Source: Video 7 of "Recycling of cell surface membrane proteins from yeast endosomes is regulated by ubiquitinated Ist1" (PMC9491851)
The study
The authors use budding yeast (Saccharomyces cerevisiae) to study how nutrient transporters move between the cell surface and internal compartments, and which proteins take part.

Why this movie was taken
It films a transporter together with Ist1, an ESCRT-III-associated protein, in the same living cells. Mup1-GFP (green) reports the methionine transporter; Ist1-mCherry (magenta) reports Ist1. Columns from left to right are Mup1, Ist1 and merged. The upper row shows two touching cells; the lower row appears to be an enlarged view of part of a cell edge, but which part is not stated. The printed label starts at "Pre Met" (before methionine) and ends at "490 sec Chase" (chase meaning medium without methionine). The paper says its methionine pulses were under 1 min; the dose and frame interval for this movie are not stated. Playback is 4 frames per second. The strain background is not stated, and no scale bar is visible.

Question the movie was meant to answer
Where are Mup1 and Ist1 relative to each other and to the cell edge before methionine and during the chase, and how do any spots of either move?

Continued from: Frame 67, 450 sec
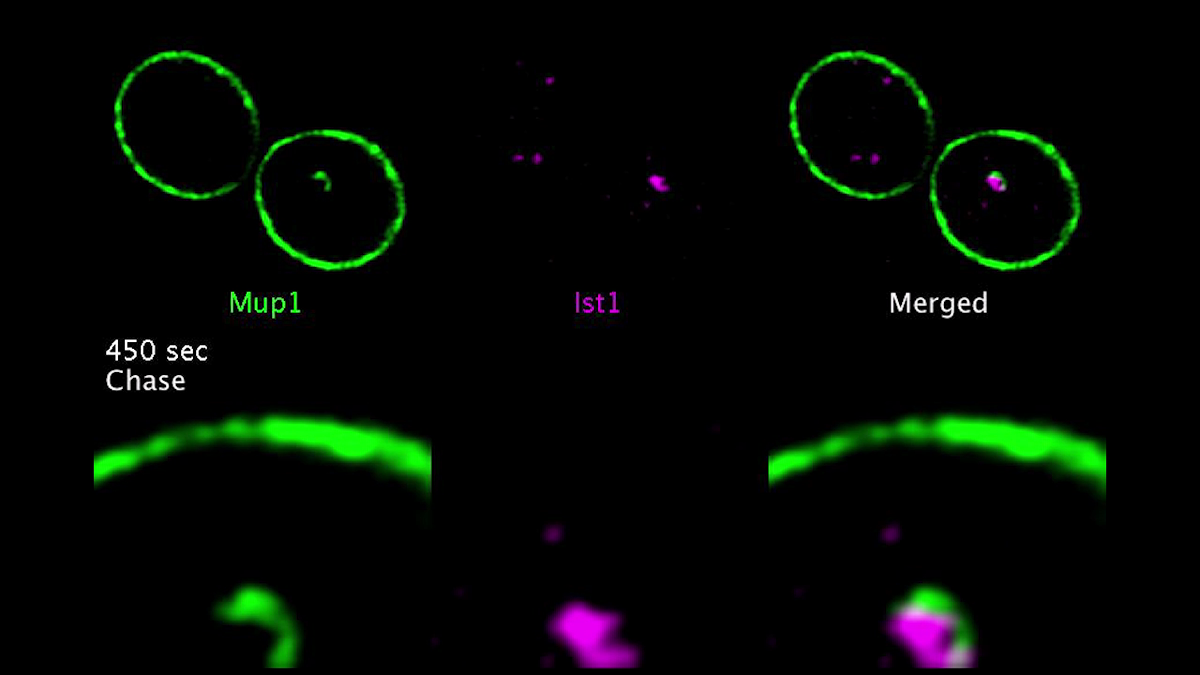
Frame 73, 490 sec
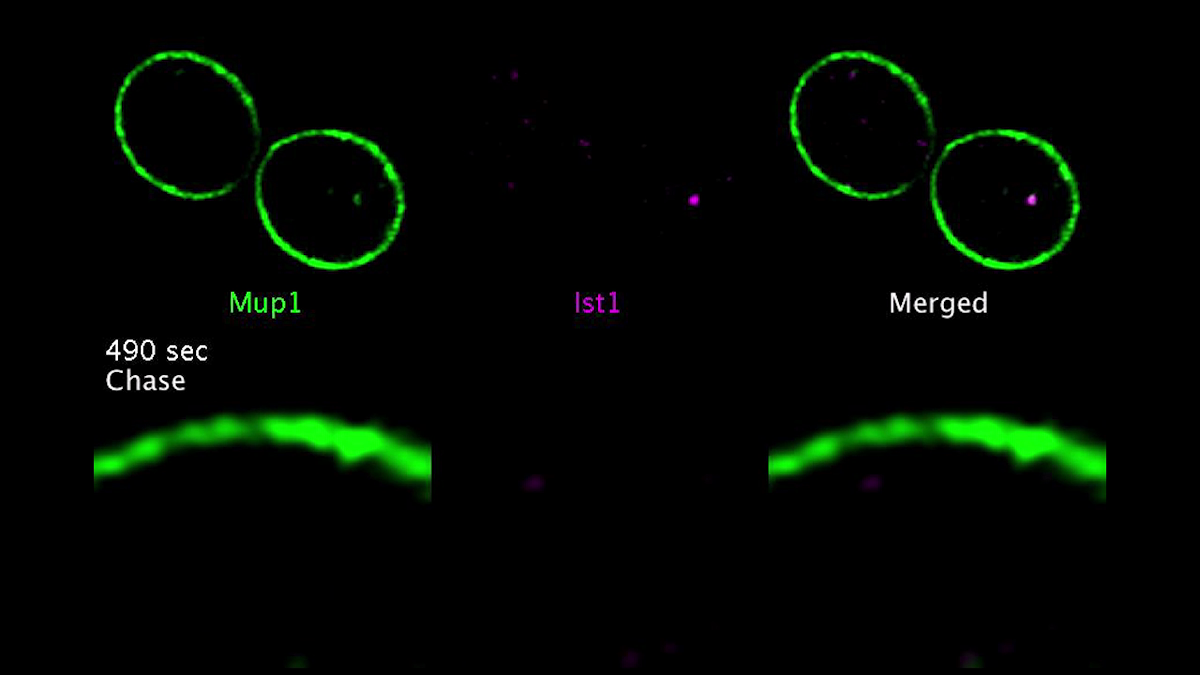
The main Mup1-carrying endosome in the enlarged cell appears to break up and lose much of its visible cargo. At 460 seconds Mup1 overlaps an elongated Ist1 body, with a small Mup1 bud at its outward end where Ist1 is nearly absent, a possible carrier forming. By 470 several dimmer Mup1 spots lie among a row of Ist1 spots. Ist1 clusters again at 480, and at 490 one compact Ist1 spot carries dim Mup1, with a fainter Mup1 spot left behind. The pair lies about a quarter of the cell's width from the 450-second site, away from the contact but no nearer the rim. Visible internal Mup1 has fallen to about a third of its level at 460 seconds. Tubule fission followed by regrouping fits, but rapid movement during scanning could also split or smear one structure, and the neighbour's slowly shrinking, more uneven outline shows that the focal plane has been sliding again since about 350 seconds, so some cargo may simply be out of view.

No spot is seen reaching the surface, and a small inward rim bulge at 490 without Ist1 could be uptake, delivery or flicker. The neighbour shows faint Mup1 beside Ist1 near its membrane. Partial overlap on mobile endosomes is therefore well supported; recycling remains an inference, and neither surface pool visibly changed.

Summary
Yeast kept without methionine hold their permease Mup1 at the surface. From other work, methionine transport triggers Mup1 ubiquitination and endocytosis, after which it goes to the vacuole or back to the surface (PMC8050425). Ist1 spots probably mark ESCRT endosomes; in a companion film they largely coincide with Vps4. Before methionine, Mup1 lined both cells and the bright Ist1 spots carried no clear Mup1. Faint internal Mup1 met Ist1 from 10 seconds into the chase, and overlap was strong by 90. At 110 seconds a pair touched the enlarged cell's membrane; at 120 its Mup1 was only a local brightening of the rim, and by 130 both that and the bright Ist1 had gone. Focus slid slowly until 190 seconds, changed briefly at 180 and was restored at 200, so comings and goings from 170 to 200 are uninterpretable. From 300 seconds, in steady focus, internal Mup1 in the enlarged cell rose severalfold and sat deeper on changing Ist1 structures, which seemed to fragment by 470 as focus slid again. The surface pool never visibly changed, and no vacuolar build-up appeared.

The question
The movie answers this partly. Location is clear: before methionine, Mup1 is at the cell edge and Ist1 in separate internal spots; during the chase, small amounts of Mup1 partly overlap mobile Ist1 spots near the membrane and deeper. Of 107 clear internal Mup1 spots, counted view by view, about three-quarters touch Ist1, against about a tenth when the Ist1 pictures are taken from other times, so the overlap is not chance. Some Ist1 spots lack detectable Mup1, and some Mup1 spots lack Ist1 (350 seconds). Movement is less certain. Pairs appear to approach the membrane at 100–120 and 220–230 seconds, but others wander back inward (370–400). With ten seconds between views of one plane, spot identity, fusion and delivery cannot be established. The rim display is also clipped over much of its length, which would hide a small gain. Recycling is consistent with the movie but unproven.

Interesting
First, internal cargo has two phases in the enlarged cell: brief, mostly shallow pairs until about 290 seconds, then persistent deep Mup1 and Ist1 together. The change is fairly certain in this plane; its cause is not. Continued uptake, endosome fusion or a slower sorting step could explain it. Photoactivating surface Mup1 and following it with early and late endosome markers, with and without Ist1, would distinguish them. The neighbour shows no such rise, so more cells, imaged as whole volumes, are needed.

Second, Mup1 changes sides relative to Ist1: inward at 430 seconds, mostly outward at 450. Fluid subdomains, a bent tubule or rotation could cause this. Simultaneous two-colour, faster volumetric imaging, then correlative electron microscopy, would help.

Third, Mup1 stands at nearly the same cortical site at 200, 250 and 270 seconds, with an Ist1 spot there at 220. This could be a preferred docking or uptake site, or one endosome dwelling just under the membrane; confidence is low. Marking endocytic patches and exocytic sites in the same cells would test it.

